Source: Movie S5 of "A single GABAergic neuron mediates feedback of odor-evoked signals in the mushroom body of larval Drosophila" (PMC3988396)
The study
The authors study inhibitory (GABA-releasing) neurons connected to the mushroom bodies, brain centers for odor memory, in Drosophila larvae. They focus on the larval APL neuron, which has branches in the calyx and in the lobes of the mushroom body.

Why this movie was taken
To record calcium in the APL neurons of a wandering third-instar larva given a puff of ethyl acetate. The calcium sensor GCaMP3 (brighter when calcium rises) is expressed with NP2631-GAL4, a driver line that labels the APL. Single grayscale panel, live spinning disc confocal, 40x air objective; the field includes the APLs of both sides of one brain. Nothing in the frames labels the calyx, the lobes or the odor period. The general protocol is 2 s rest, 2 s odor, 2 s recovery; the frame interval of this file and the scale are not given. Movie S6 is a false-color version.

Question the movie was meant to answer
Does GCaMP3 fluorescence in these neurons change around the odor puff, and if so, where and when?

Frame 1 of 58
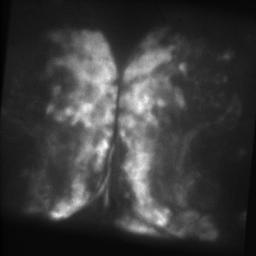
The system is a feedback inhibitory circuit in the larval mushroom bodies. Projection neurons bring odor signals from the antennal lobe to the calyx, where Kenyon cells sample them and send axons into the lobes. In earlier work, each hemisphere has one APL, a large GABA-releasing neuron spanning both compartments. In the larval connectome, Kenyon cells contact the APL in both calyx and lobes, but the APL contacts them back only in the calyx (PMC5856778), so lobe activity could restrain the odor code at its input. The ethyl acetate puff should activate olfactory receptor neurons, then projection neurons and Kenyon cells. If this drive reaches the APL, calcium entering through voltage-gated channels or receptors should brighten GCaMP3, and the branches that brighten would show where the cell is engaged.

Here the two hemispheres flank a dark midline, each holding dense, patchy labeled neuropil and an elongated bright tract or domain, with fine neurites near the midline. Much fainter neurites lie lateral to these, including a thin curved process that is clearer in one hemisphere. The signal is probably not all APL, since the driver may label other neurons, and I cannot assign calyx or lobes with confidence. The neurons already glow unevenly, but that reflects sensor amount, membrane density and focus as well as resting calcium. This frame is therefore a reference, probably before odor, and shows no response by itself.

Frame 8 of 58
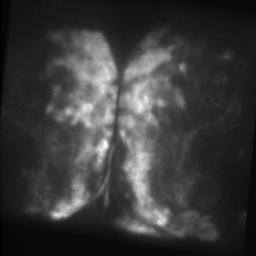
The labeled neurons show no response yet, and their signal drifts gently downward. GCaMP3 does not brighten in the dense neuropil of either hemisphere, in the elongated tracts or in the fine midline neurites, and the patchy pattern keeps its shape. The decline is uneven: the medial neuropil loses under 2%, while the faint lateral branches beside the tract ends lose about 7% in both hemispheres. Bleaching probably explains part of this. Unequal loss could also mean that calcium in the lateral neurites is settling from a slightly higher level, perhaps after earlier activity or the onset of imaging light; the frames cannot separate these.

The simplest reading is that odor drive has not yet reached the APL and Kenyon cell excitation is low, so little calcium enters its branches. This would fit the rest period before the puff, but without an odor marker I cannot exclude that the puff has begun and the response is delayed or too small to see. GCaMP3 also misses weak calcium changes, so the absence of a rise does not prove that the neurons are silent. The stable positions make later brightening easier to trust.

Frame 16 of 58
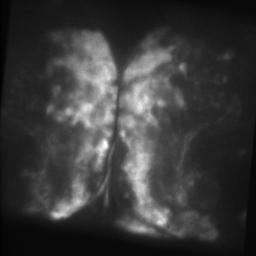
A calcium rise has begun in the lateral neurites of both hemispheres. It starts at about frame 14 and grows over the next frames: branches beside the far ends of the tracts are already roughly 20% above their earlier level on both sides. The thin curved process lateral to the tract rises by about 10%, more visibly in one hemisphere. A faint patch of puncta farther lateral brightens by less than 10% and seems to lag the branches. The dense medial neuropil and the elongated tracts do not brighten, so the response is local.

If the lateral neurites belong to the APLs, Kenyon cell or projection neuron input is probably depolarizing them and letting calcium in. Thin neurites have a large surface for their volume, so their calcium can rise quickly. The steady medial signal may come from other NP2631 neurons, or from APL branches not yet engaged.

A focus shift could also sharpen faint processes, but the bright structures keep their shape and sharpness while matching sites brighten on both sides. I therefore read this as a real onset, although the unmarked puff leaves its trigger unproven.

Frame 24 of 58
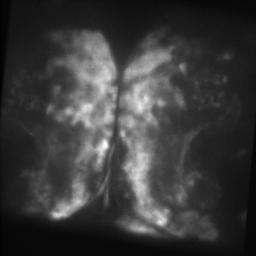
The lateral neurites now reach a strong, two-sided calcium rise. A scattered set of puncta far lateral to the dense medial neuropil stands out in both hemispheres, more sharply in one. The curved process brightens on both sides, as do the branches beside the tract. Most of the rise comes early in the interval and then holds, with the most responsive branches and puncta about a third above their earlier level and the process about a fifth. The puncta reach half of their rise about one frame after the branches, and along the process the rise is earliest near the branches. The medial neuropil and tracts stay nearly unchanged.

This pattern suggests that one connected neuron on each side is being depolarized, probably the APL driven by ethyl acetate. The puncta resemble the punctate calyx seen in reconstructed mushroom bodies from the same study, where lateral neurites link that calyx with the lobes. The branches beside the tract ends would then lie at the lobes. The timing fits excitation starting in lobe branches and reaching the calyx slightly later, but one frame is a small lag. The steady medial signal probably belongs largely to other NP2631 neurons. A focus shift confined to the lateral tissue remains possible, but matching changes on both sides make it unlikely.

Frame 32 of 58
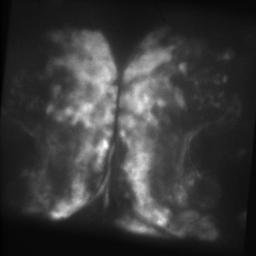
The lateral neurites are now losing calcium, so the rise I described earlier looks like a transient. The far-lateral puncta fade gradually on both sides, and the curved process and the branches near the ends of the tracts also dim, though they stay visible. The medial neuropil and tracts barely change, so bleaching across the whole field does not explain the loss.

Excitation of the presumed APL has probably weakened, leaving calcium pumps, exchangers and buffers to lower calcium faster than it enters. GCaMP3 releases calcium slowly, so the real fall may be steeper than the fading suggests. The puff may have ended, or receptor neurons and their synapses may have adapted while odor was still present; GABA released by the APL could also be reducing its own Kenyon cell drive. The frames cannot separate these.

The curved process now resolves into finer strands, so a small focus change may contribute, but parallel fading on both sides favors calcium decay.

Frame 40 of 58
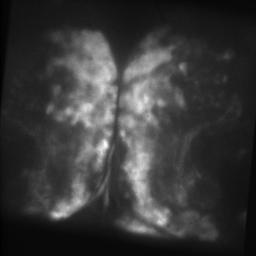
The presumed APLs continue to clear calcium, so their response now looks like a single transient returning toward rest, with no second rise. In both hemispheres the branches beside the tract ends fade gradually, and most far-lateral puncta sink close to background. The curved process also dims along its length but can still be traced. The medial neuropil and tracts hold nearly steady, which again argues against bleaching across the field.

The three sites do not fall in step. By frame 40 the puncta keep only about a quarter of their peak rise, while the branches and process keep about two fifths. Excitation has probably fallen throughout each neuron, leaving pumps and exchangers to remove the remaining calcium, but the punctate branches either lose their drive sooner or clear calcium faster. If they are the calyx branches, where the larval APL contacts Kenyon cells (PMC5856778), lower calcium there should reduce GABA release and ease inhibition, though neither is measured here. A couple of brighter lateral spots fade much less than their neighbours; they may hold more sensor or belong to other NP2631 neurons.

The decay fits the end of the puff, but adaptation during continuing odor would look similar.

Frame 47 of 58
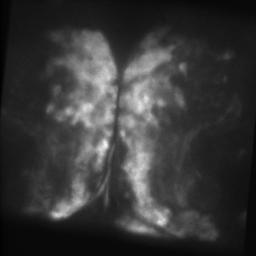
The presumed APLs complete their calcium recovery in these frames, with no sign of renewed excitation. The branches beside the tract ends and the curved process fall at least as fast as before and reach their pre-rise level by about frame 46 or 47 in both hemispheres. The far-lateral puncta merge into background slightly earlier and end a little dimmer than before the rise. The medial neuropil and tracts lose only about 1%, so this is mostly the end of the response and not bleaching.

The fall has no clear slow tail. One simple exponential clearance after an abrupt end of drive would slow as it neared rest, so calcium entry probably kept waning during the fall, with pumps, exchangers and GCaMP3's own calcium release shaping the rest. The curved process can still be traced, which probably reflects sensor glowing at resting calcium. The bright lateral spot nearest the medial neuropil hardly changes, so it more likely belongs to another NP2631 neuron or holds more sensor. Bleaching could explain why the puncta end below their starting level, and the puff's end is still unmarked.

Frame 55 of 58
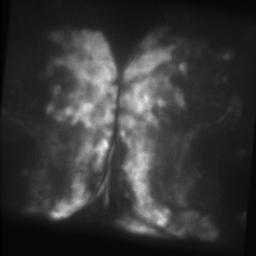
The presumed APLs stay at rest, and no second calcium rise appears. The branches beside the tract ends and the curved lateral process vary by little more than the flicker between frames, and the medial neuropil, tracts and midline neurites stay steady. Calcium entry and removal are probably balanced again, with little Kenyon cell drive reaching the APLs. The far-lateral puncta drift only slightly lower, which slight bleaching could explain.

The curved process is still traceable, so part of its signal is probably sensor glowing at resting calcium. The few lateral spots that persist also look like stable baseline label.

Taken together, the movie shows one two-sided transient visible only in the lateral neurites, with a faster rise than fall: about 9 frames from onset to peak and about 20 from the end of the plateau back to baseline. That fits a brief odor response followed by recovery, but without a puff marker or a no-odor control here, ethyl acetate remains the likely cause rather than a demonstrated one.

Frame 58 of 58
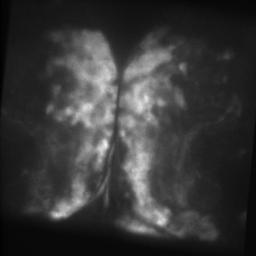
The presumed APLs end the movie in a resting state, with no visible calcium change in these last frames. The curved lateral process, the branches beside the tract ends and the few persistent lateral spots hold their signal, and the medial neuropil, tracts and midline neurites vary only by flicker between frames. Calcium entry and removal are therefore probably balanced, and any remaining Kenyon cell drive is too weak for GCaMP3 to report.

This plateau supports my reading that the signal still outlining the curved process is mostly sensor at resting calcium. The bright baseline label could still hide a small APL response within the medial neuropil or tracts. Whether the APL responded throughout its calyx and lobe branches thus remains open.

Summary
In the larval mushroom body, projection neurons carry odor signals to Kenyon cells in the calyx. Kenyon cells contact the APL in both calyx and lobes, while the APL contacts them back in the calyx (PMC5856778), where its GABA should restrain them. Here NP2631 neurons glow with GCaMP3 in both hemispheres, probably including cells other than the APL. No clock or frame interval is given, so frame numbers are the only times.

Before the response the signal drifted down, more in the lateral branches than in the medial neuropil. At about frame 14, calcium began to rise on both sides in the branches beside the tract ends and the curved lateral process, with far-lateral puncta following about a frame later. The rise was largely complete by frame 20 and peaked around frames 22 to 26. It then fell through frames 32 and 40, the puncta fading ahead of the branches, and reached baseline by about frame 47 without a slow tail. The signal stayed flat to frame 58. The medial neuropil and tracts only declined slowly, by several percent over the movie. Calcium probably entered the presumed APLs during a brief drive, then was cleared by pumps and exchangers.

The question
Largely answered for whether and where, but not for cause. GCaMP3 fluorescence does change: the lateral neurites in both hemispheres brighten once and recover. The start is at about frame 14, the strongest signal at frames 22 to 26, and baseline returns by about frame 47. The responding sites are the far-lateral puncta and the branches beside the tract ends, each up by about a third in their most responsive parts, and the curved process, up by about a fifth. Parallel changes on both sides, beside medial label that stays equally sharp and does not brighten, argue strongly against bleaching or whole-field drift. The layout matches reconstructed mushroom bodies from the same study, with the puncta as calyx and the branches as lobes, but nothing in these frames labels them. The movie cannot tie onset to ethyl acetate, because the puff is unmarked and there is no no-odor control, and it cannot give times in seconds.

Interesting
1. The branches beside the tract ends reach half of their rise about one frame before the far-lateral puncta on both sides, and along the process the rise is earliest near the branches. If these are lobe and calyx branches, excitation may begin in the lobes and spread to the calyx, where the larval APL has its output. Confidence is moderate in the lag and low in the cause, since it is only about one frame and the puncta could simply receive slower local input. Faster imaging with a compartment marker, plus silencing of Kenyon cell output, would test this.

2. The response looks sharper in one hemisphere, but the relative rises are similar: branches and process are somewhat stronger on that side, and the puncta are not. Brain tilt or focal depth is the likely reason, and my confidence in a biological difference is low. Repeated puffs, volume imaging and a calcium-insensitive reference marker would separate these.

3. The puncta brighten as separate spots and fade sooner than the branches, and a few persistent spots barely change. APL branches may contact active inputs unevenly and lose their drive earlier in the calyx, while the stable spots may belong to other NP2631 neurons. I am moderately confident in the pattern, less so in its cause. Several odors tested in single-cell-labeled APLs would show whether the responding spots depend on odor.

